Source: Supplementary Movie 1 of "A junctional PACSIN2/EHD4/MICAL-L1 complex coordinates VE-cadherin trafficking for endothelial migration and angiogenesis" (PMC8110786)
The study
The authors work on PACSIN2, a curvature-sensing F-BAR protein already known to be found at some cell-cell junctions of endothelial cells. They test what it does in the movement of endothelial cells and in blood vessel growth, using cultured human umbilical vein endothelial cells (HUVECs) and mouse retinas.

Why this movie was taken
It is a scratch wound assay comparing control and PACSIN2-depleted cells. Confluent HUVEC monolayers on fibronectin were scratched with a pipette tip, washed and filmed. Three panels are shown side by side, labelled in the frames: left, shControl (non-targeting short hairpin RNA); middle, shPacsin2-D11; right, shPacsin2-E1 (two different short hairpin RNAs against PACSIN2). The cell-free band across each panel is the scratch, with the cell sheet above and below it. Imaging is phase contrast with a 10x dry objective; there is no fluorescent marker, and the grey levels do not report any protein. One frame every 10 min for about 9 h; the clock at top left runs from 00:00 h to 09:00 h. No scale bar is given.

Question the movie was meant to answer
Does lowering PACSIN2 change how endothelial cells behave after a scratch, and if so, how?

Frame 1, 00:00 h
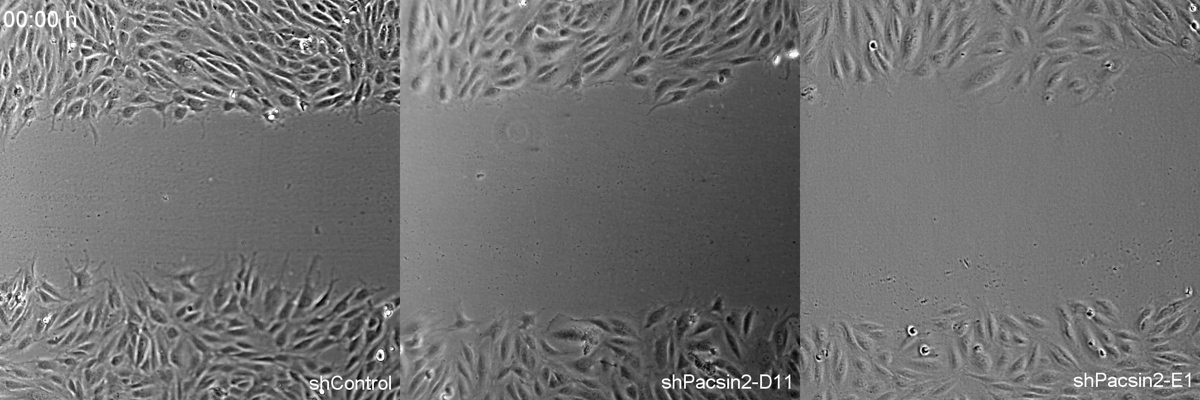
Each panel is a sheet of HUVECs, endothelial cells that spread on fibronectin through integrins and hold one another through VE-cadherin junctions tied to actin. Scratching removes a strip of neighbours, so the cells at the new margin lose contact on one side. In other endothelial wounds, such cells push out Rac- and Arp2/3-driven lamellipodia, while junctions pass pulling forces to the followers, so the sheet advances as a connected group. PACSIN2 bends membrane; in earlier work it gathers at the trailing end of junctions under one-sided pull and restrains VE-cadherin internalization there [PMC4947187]. Losing it could therefore alter speed, direction, or how well leaders and followers stay joined. Two independent hairpins guard against off-target effects.

At 00:00 h broad lamellipodia are scarce and the fibronectin between the margins is bare, but the control sheet is not wholly unresponsive: many of its border cells, most densely along the lower margin, already carry thin processes pointing into the gap. These are either early protrusions or retraction fibres left by the scratch; a still image cannot separate them. The knockdown margins carry fewer. Rounded, bright cells at the margins are probably damaged. The control sheet is more densely packed and its gap is only about 60% as wide as in both knockdowns, so time to closure alone would be an unfair comparison; edge advance and cell cohesion will be more informative.

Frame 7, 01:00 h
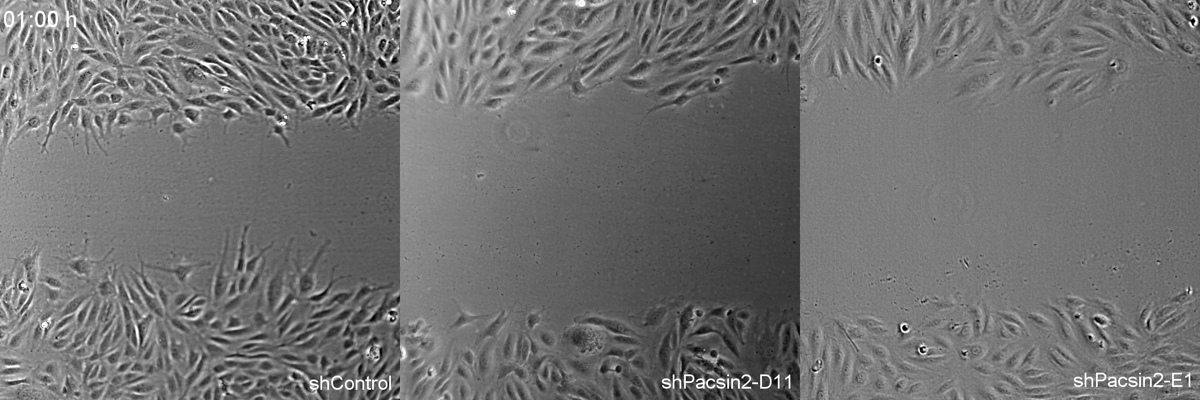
The control sheet starts to move as a group at once. Its border cells polarise toward the free space, several lengthening thin, tapering processes across the fibronectin, most clearly on the lower margin; meanwhile the first rows of cell bodies advance by nearly half a body length in the hour, and cells a few rows behind advance almost as far. This growth settles the earlier ambiguity, since retraction fibres would not keep extending: at least some are active protrusions, probably driven by actin polymerisation and anchored by new integrin adhesions. Because followers shift with the front so early, either junctions already pass the pull backwards or rear cells crawl by themselves, perhaps relaxing out of a crowded sheet.

Both PACSIN2-depleted sheets remain attached, but their front rows move only about a tenth of a body length, with fewer long processes, so the difference is present from the first hour. In D11, one large, granular lower-border cell pulls in its broad front lamella and becomes compact, perhaps from contraction or scratch injury. A nearby D11 border cell rounds by 00:10 h with a dark bar across its middle and flattens by 00:40 to 00:50 h as two adjoining cells, so it almost certainly divided. Lower density and a wider gap remain alternative reasons for the slow margins.

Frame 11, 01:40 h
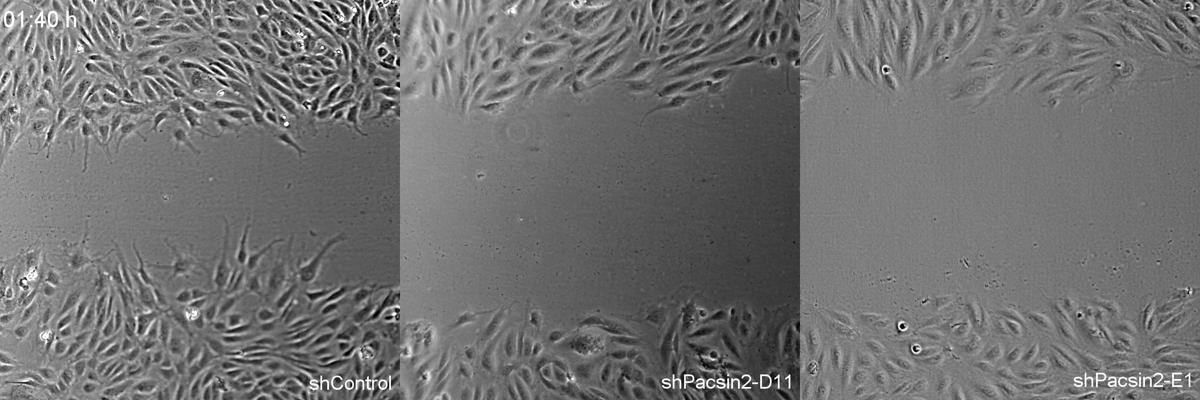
The control border cells explore and travel at the same time. On the upper margin, slender processes lengthen, fork at their tips and are partly remodelled, while the cell bodies behind them keep moving forward more slowly than the fastest tips; two star-shaped cells at the lower front re-form their arms and one flattens. This turnover suggests actin-driven extension with adhesions that only partly hold. Even so, the front rows gain about a third of a body length in 40 min and the cells behind them almost as much, so the sheet does not wait for its longest processes to settle.

Just behind the control's lower margin, one cell abruptly contracts and blebs at 01:10 h, then stays compact and bright; another near the edge blebs from 01:30 h. Apoptosis or delayed scratch injury is likely, so cell loss is not peculiar to the knockdowns.

In E1, a lower-border cell rounds at 01:10 h, appears as two bright bodies at 01:20 h and flattens by 01:30 h, probably a division. Otherwise both PACSIN2-depleted sheets stay connected and advance by less than a tenth of a body length, with no clear loss of cohesion yet.

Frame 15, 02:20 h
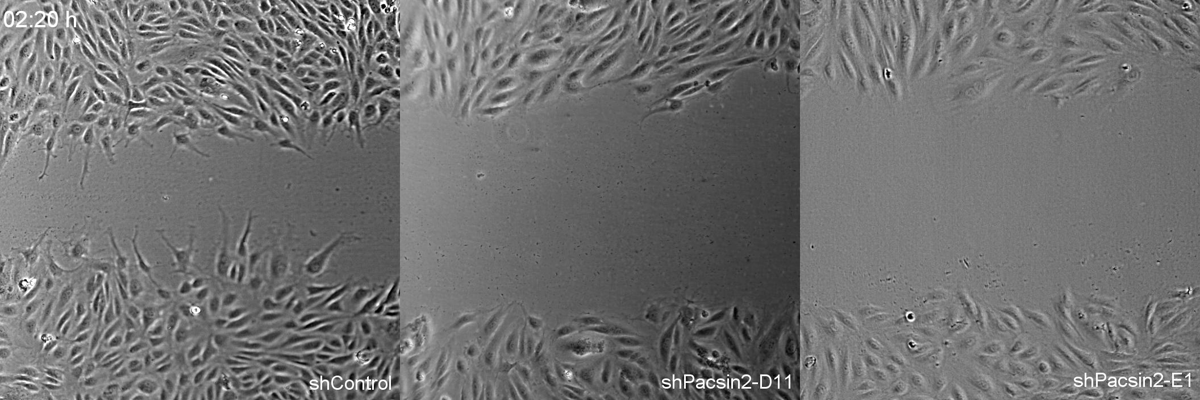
Individual control leaders now stretch out ahead of a sheet that is itself moving. On the lower front, one slender leader's body slides forward behind its extending, forking tip while a long rear strand still reaches a cell behind it. Its front adhesions are therefore probably holding well enough for actomyosin to pull the body, and the strand could be a junctional link under tension or simply a slowly retracting tail. A star-shaped neighbour also shifts slightly forward and re-forms its arms. On the opposite margin, processes lengthen steadily over the 40 min. Followers move at nearly the same pace as the front rows, roughly a third of a body length, so these leaders are the tip of a collective advance and need not be its only source of pull.

The blebbing control cell shrinks to a small, bright sphere by 01:50 h and does not respread, which favours death over a reversible rounding.

Both PACSIN2-depleted sheets still advance little, about a tenth of a body length, but they can polarise: pointed cells now reach from the lower margins of D11 and E1. Their border cells remain attached, so there is still no clear loss of cohesion.

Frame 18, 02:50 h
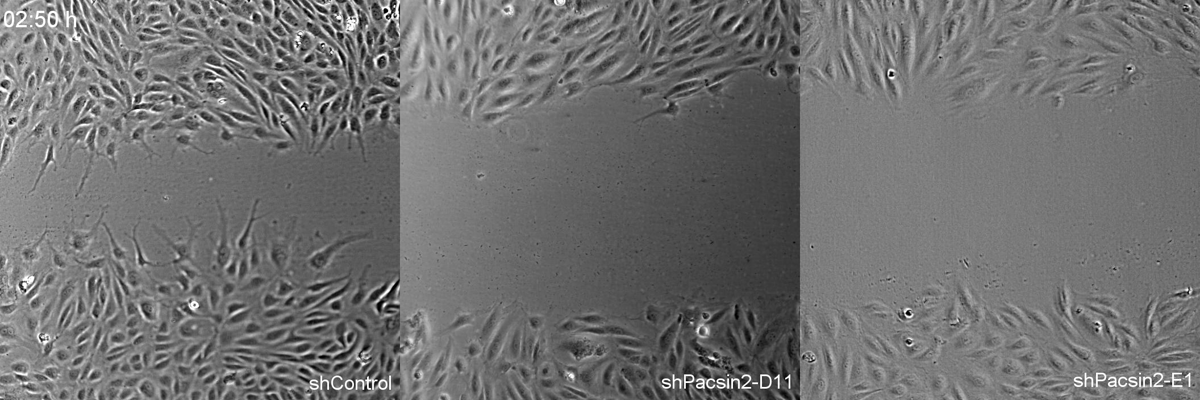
Control leaders differ in how well they convert protrusion into movement. On the upper margin, one of two neighbouring leaders slides its body about 70% as far as its tip advances in the 30 min and narrows away from the cell behind it, so its front adhesions probably hold against actomyosin pull. Its neighbour lengthens its process while its body moves much less. A third upper-border cell fails: between 02:30 and 02:50 h it pulls in its long process and becomes compact at the margin, so that front let go. On the lower margin, the slender leader reaches slightly deeper, and a broad-bodied neighbour stretches a long process sideways along the gap while its body hardly shifts. Behind them all, the packed rows keep advancing at about half a body length per hour.

In D11, a spindle-shaped cell just behind the lower margin abruptly rounds between 02:30 and 02:40 h and stays smooth and bright at 02:50 h. Its lack of obvious blebbing favours mitotic entry over death, but only two daughters would confirm that. Border cells beside it keep remodelling thin lamellae and fine processes with almost no net advance. Both PACSIN2-depleted sheets thus remain protrusive and cohesive, but their front rows move at roughly a quarter to a third of the control's pace.

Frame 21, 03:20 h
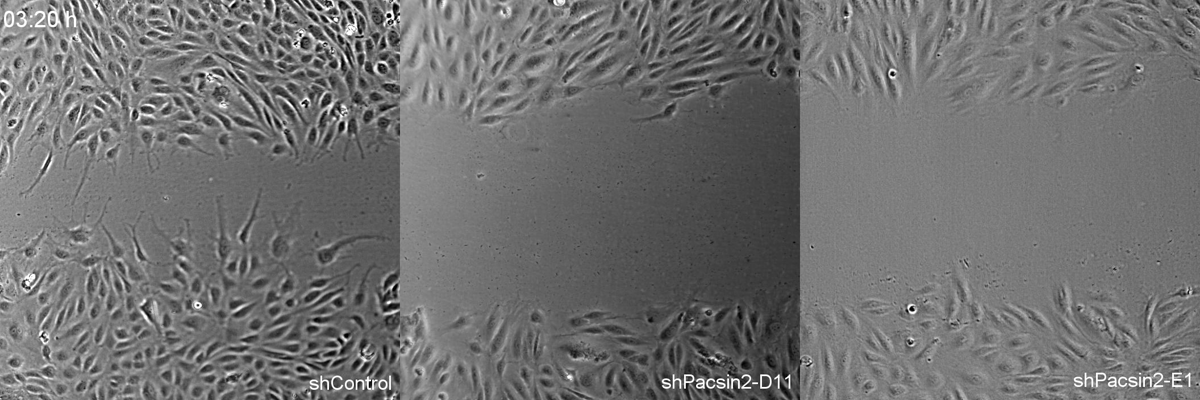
A control leader completes a cycle of reach and pull. On the upper margin, the cell whose body had been sliding into its long process moves further and becomes spindle-shaped, so its front adhesions are probably firm enough for actomyosin to pull the body forward. On the lower margin, the broad-bodied cell draws its sideways process into a longer, thinner, curved arm while its body stays almost in place. The followers keep creeping forward at nearly the pace of the front rows, so leaders move within a sheet that advances as a whole.

In D11, the rounded cell behind the lower margin becomes two adjoining bodies by 03:00 h, and these flatten among their neighbours by 03:10 h. This supports mitosis over death, as suspected earlier, and shows that PACSIN2-depleted cells can divide and respread. Cells beside it keep remodelling fine processes, yet both knockdown margins advance only about a third as fast as the control's and stay largely continuous. The slower front is suggestive, but lower density and a wider gap remain alternative explanations.

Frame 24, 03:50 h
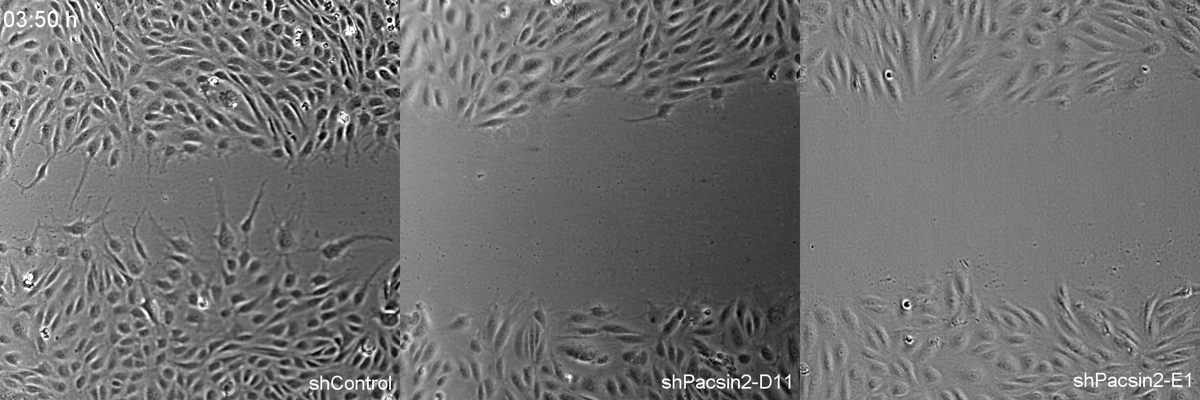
Some control leaders now match reach with body movement, and visible links join them to the moving sheet. On the lower margin, the slender leader's body advances at least as far as its tip, mostly in the first 20 min, so front adhesion and actomyosin pulling seem roughly matched. A short rear strand reaches a cell behind it, which edges forward while its two neighbours splay apart. That favours a link under tension over a mere retracting tail, although followers across the sheet are moving anyway, so this one could be crawling by itself. A star-shaped leader also moves forward, trailing strands to cells behind, and the broad-bodied cell sends a thin process back toward it, possibly to make contact. On the upper margin, several border cell bodies also step forward behind lengthening processes.

Both PACSIN2-depleted margins advance slowly and remain largely continuous. Their weaker response covers body movement as well as leader protrusion, but the sparser starting sheets could still contribute.

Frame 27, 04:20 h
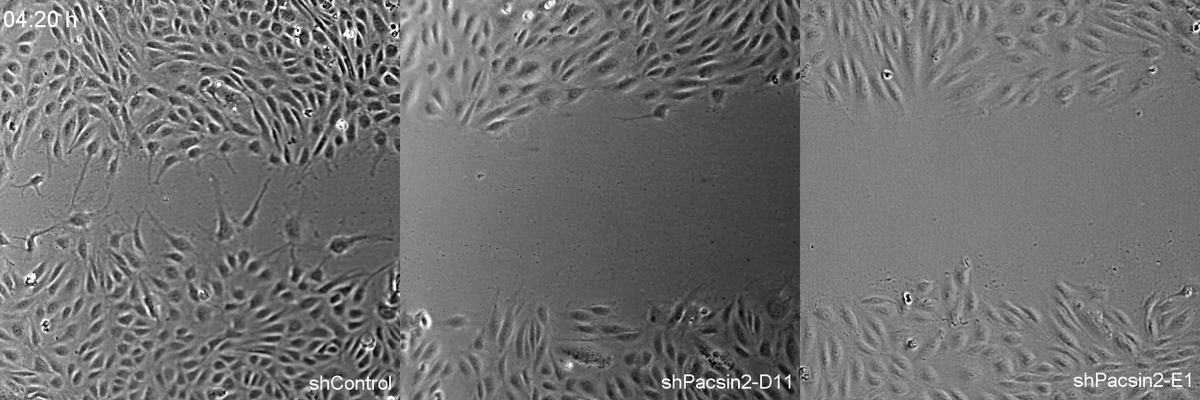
Strands tie several control leaders to cells behind them as the whole margin advances. On the lower margin, the star-shaped leader moves forward, mostly after 04:00 h, while strands converging at its rear still reach the sheet and one connected follower shifts the same way. The broad-bodied leader's body advances but its arm tip stays put, so that tip is probably well anchored. A cell behind it turns from lying along the margin to pointing at the leader, with a thin strand joining them from about 04:00 h. Tension across such a link could polarise the follower, though new free space alone might do so.

The slender leader slows, and its rear strand fades while the rows behind keep their pace, which weakens the earlier case that its pull was needed. Processes from opposite control margins now almost meet, without clear contact.

Both PACSIN2-depleted margins remain continuous and advance more slowly than the control. One D11 cell near the lower margin rounds by 04:20 h with a dark bar at its centre, which favours mitosis, but no daughters are visible yet.

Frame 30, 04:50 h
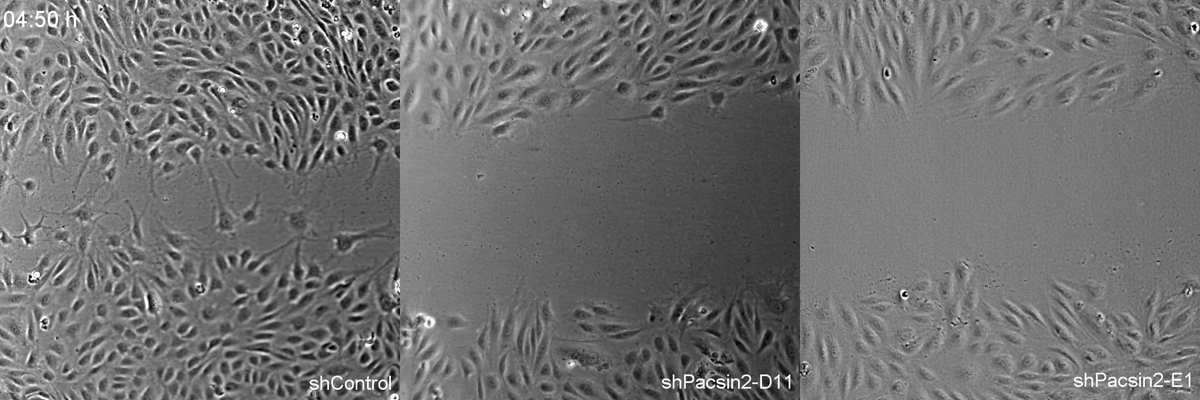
Several control leaders stop gaining ground and reset their grip while the sheets behind them keep coming. On the lower front, the slender leader pulls in much of its long front process, mostly after 04:40 h, and becomes more compact while its body advances modestly. Its front adhesions therefore probably let go. A multipolar cell between the opposite margins likewise draws in its arms and compacts.

The star-shaped leader still creeps forward. A follower's process lengthens and thickens toward the strands behind it while the follower's body hardly moves, so contact or pulling may be orienting this cell before it travels. The broad-bodied leader forks its arm, but the strand to the follower behind fades and that follower becomes compact, so the tension proposed there is not sustained.

Both PACSIN2-depleted margins remain continuous and creep forward, their gaps narrowing by only 2 to 3% of the starting width in this half hour. The rounded D11 cell at the lower margin looks like two bright bodies at 04:50 h, probably a division. Within D11's upper sheet, another cell abruptly contracts with an irregular, blebbing outline at 04:30 h and stays compact and bright, which favours death, as in the control.

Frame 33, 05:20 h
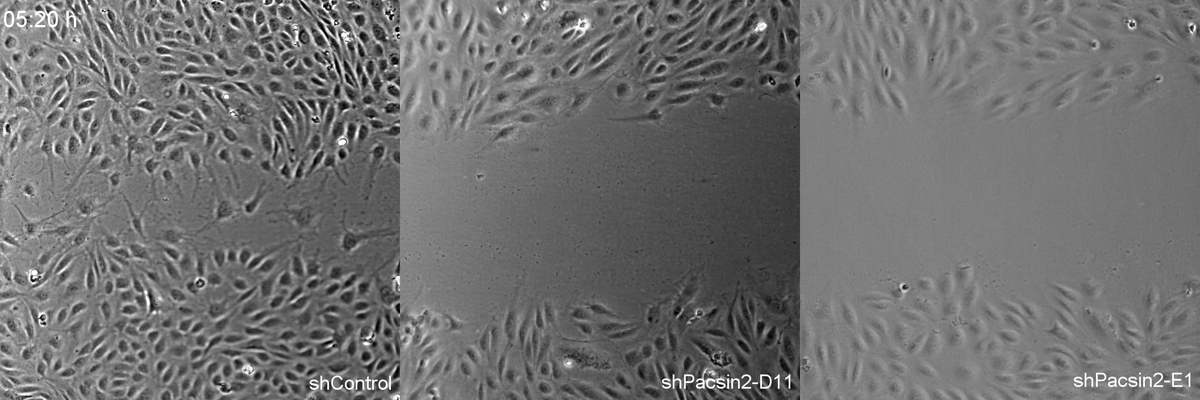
Control cells renew protrusions in the gap while both margins keep closing on them. The slender leader extends its front process and its body follows a similar distance, so adhesion and contraction seem well matched there. The star-shaped leader instead flattens nearly in place and sends out thin new processes. The follower behind it lengthens its process slightly, then draws it in after 05:00 h as its body edges forward. This could be traction on a held tip, but the shortening exceeds the body's advance, so part of the link probably let go. Another strand persists. The arm-bearing leader grows a side process by 05:10 h without travelling. Front rows and followers still move about half a body length per hour, so the sheet's advance does not hang on any one strand.

Both PACSIN2-depleted margins stay continuous and creep slowly forward, although defocus hides fine E1 processes at 05:20 h. In D11, the lower-border cell that had looked double flattens by 05:00 h and stays spread at the margin, consistent with division. The bright upper-sheet cell shrinks with debris beside it and yields no daughters, favouring death, and another upper-sheet cell becomes bright and irregular from 05:10 h, possibly dying.

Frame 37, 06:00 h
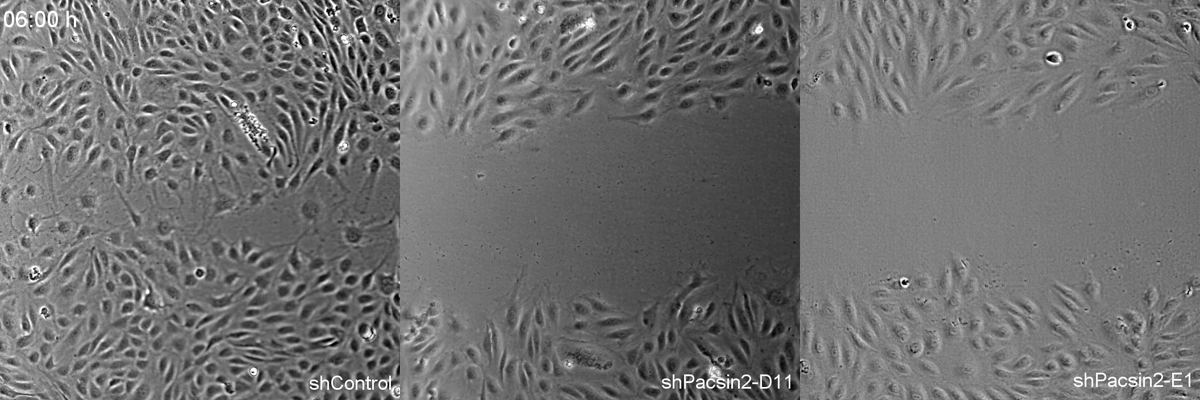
A control leader bridges the gap while others in it lose polarity. The slender leader that left the lower sheet keeps going forward: its front process touches the upper border by about 05:30 h and its body follows toward that border by 06:00 h. Probably the process is anchored there and shortening, though contact alone cannot show tension or a junction. The star-shaped leader draws in its arms and spreads into a flat disc by 05:40 h, so its protrusion becomes less directional. The arm-bearing leader also compacts and its thick arm thins, while its body hardly moves. A long process from the lower border persists and ends near the flattened cell, possibly probing for contact.

Behind the upper control margin, a broad, elongated cell that already held a granular, vacuole-like cluster blebs abruptly between 05:50 and 06:00 h. Death is likely, but its neighbours stay in place, leaving no visible hole.

Both PACSIN2-depleted margins remain continuous and creep forward, with D11's gap narrowing by a few per cent. E1's fine processes reappear as focus recovers, so their earlier absence was optical. One E1 upper-sheet cell rounds smoothly by 06:00 h, possibly entering mitosis.

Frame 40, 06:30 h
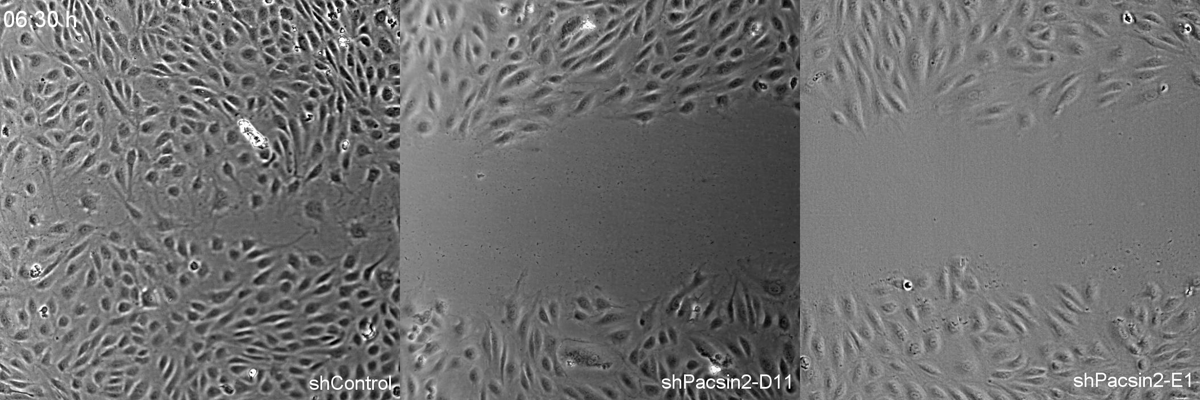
The stressed cell behind the control's upper margin is contracting violently but keeps part of its grip. It snaps from a long blebbing strip into a bright ball at its gap-facing end by 06:10 h, then stretches back along its old axis by 06:20 h and holds that shape. A detached corpse should not do this, so residual attachments, perhaps to neighbours, probably survive; passive pulling or squeezing could also explain it. Death remains likely but less certain. From 06:10 h a smooth space shows where the cell lay, perhaps thin neighbouring lamellae or exposed fibronectin.

Inside the control gap, a rounded cell sends out sideways processes, regaining some polarity, while the discs and the long process change little.

E1's rounded upper-sheet cell becomes two bodies by 06:20 h and they flatten by 06:30 h, supporting mitosis. Both PACSIN2-depleted margins remain continuous; D11's gap narrows by about 3% of its starting width in this half hour and E1's by less. E1's slow advance is therefore not a general loss of division or respreading.

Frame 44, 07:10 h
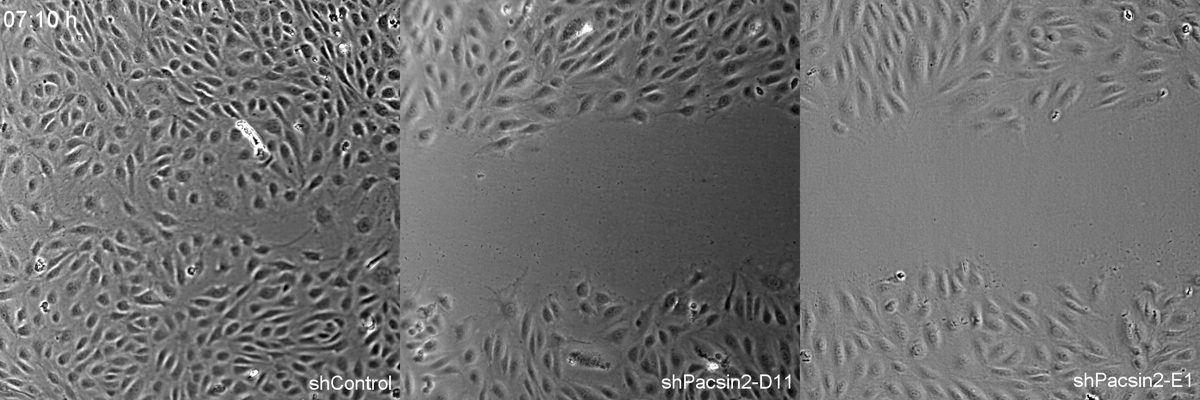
Control cells in the gap are feeling for partners more than travelling. The long process from the lower border keeps its tip almost fixed while its cell body edges along the margin and the flat disc-shaped cell creeps toward that tip, briefly sending a thin projection past it around 06:50 h. The tip is therefore probably anchored and ready for contact, but no stable bridge or shared movement shows a junction yet. On the upper border, one tapered cell draws in its tail and compacts, while another edges into the gap and turns along it; both suggest that polarity is being reset as neighbours draw near.

The blebbing cell stays in place and narrows without respreading, so death again looks the better reading despite its brief re-extension.

In D11, a pointed lower-border cell branches into several arms by 07:10 h while its body barely advances. PACSIN2-depleted cells can thus still protrude, so the shortfall may lie in gaining traction, though sparse packing remains an alternative. Both knockdown gaps stay wide.

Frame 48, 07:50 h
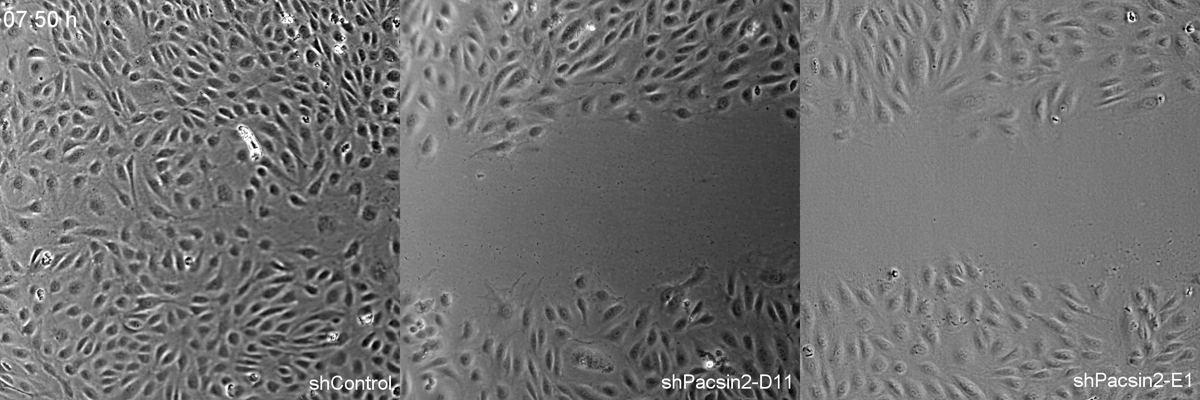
Control cells around the remaining gap are replacing long-range probing with shorter, locally aimed movements, and the front rows have slowed to little more than half their earlier pace. The lower-border cell's long process shortens and fades from about 07:20 h and is nearly gone by 07:50 h, while its body stays almost in place. Its adhesions therefore probably released, or the arm thinned and collapsed, without traction. This weakens my earlier reading of a firmly anchored tip ready for contact. The flat disc-shaped cell beyond it stays spread and hardly moves.

On the upper border, a triangular cell turns toward the gap and by 07:50 h lowers a tapered process beside a rounded cell there. A nearby compact cell elongates and edges forward. Polarity is thus being renewed by some cells as others lose it; contact cues or remaining free space could guide them.

The blebbing control cell never respreads, further favouring death. Both PACSIN2-depleted margins remain connected and creep on slowly; D11's branched border cell keeps arms without clear body advance, consistent with protrusion that yields little traction.

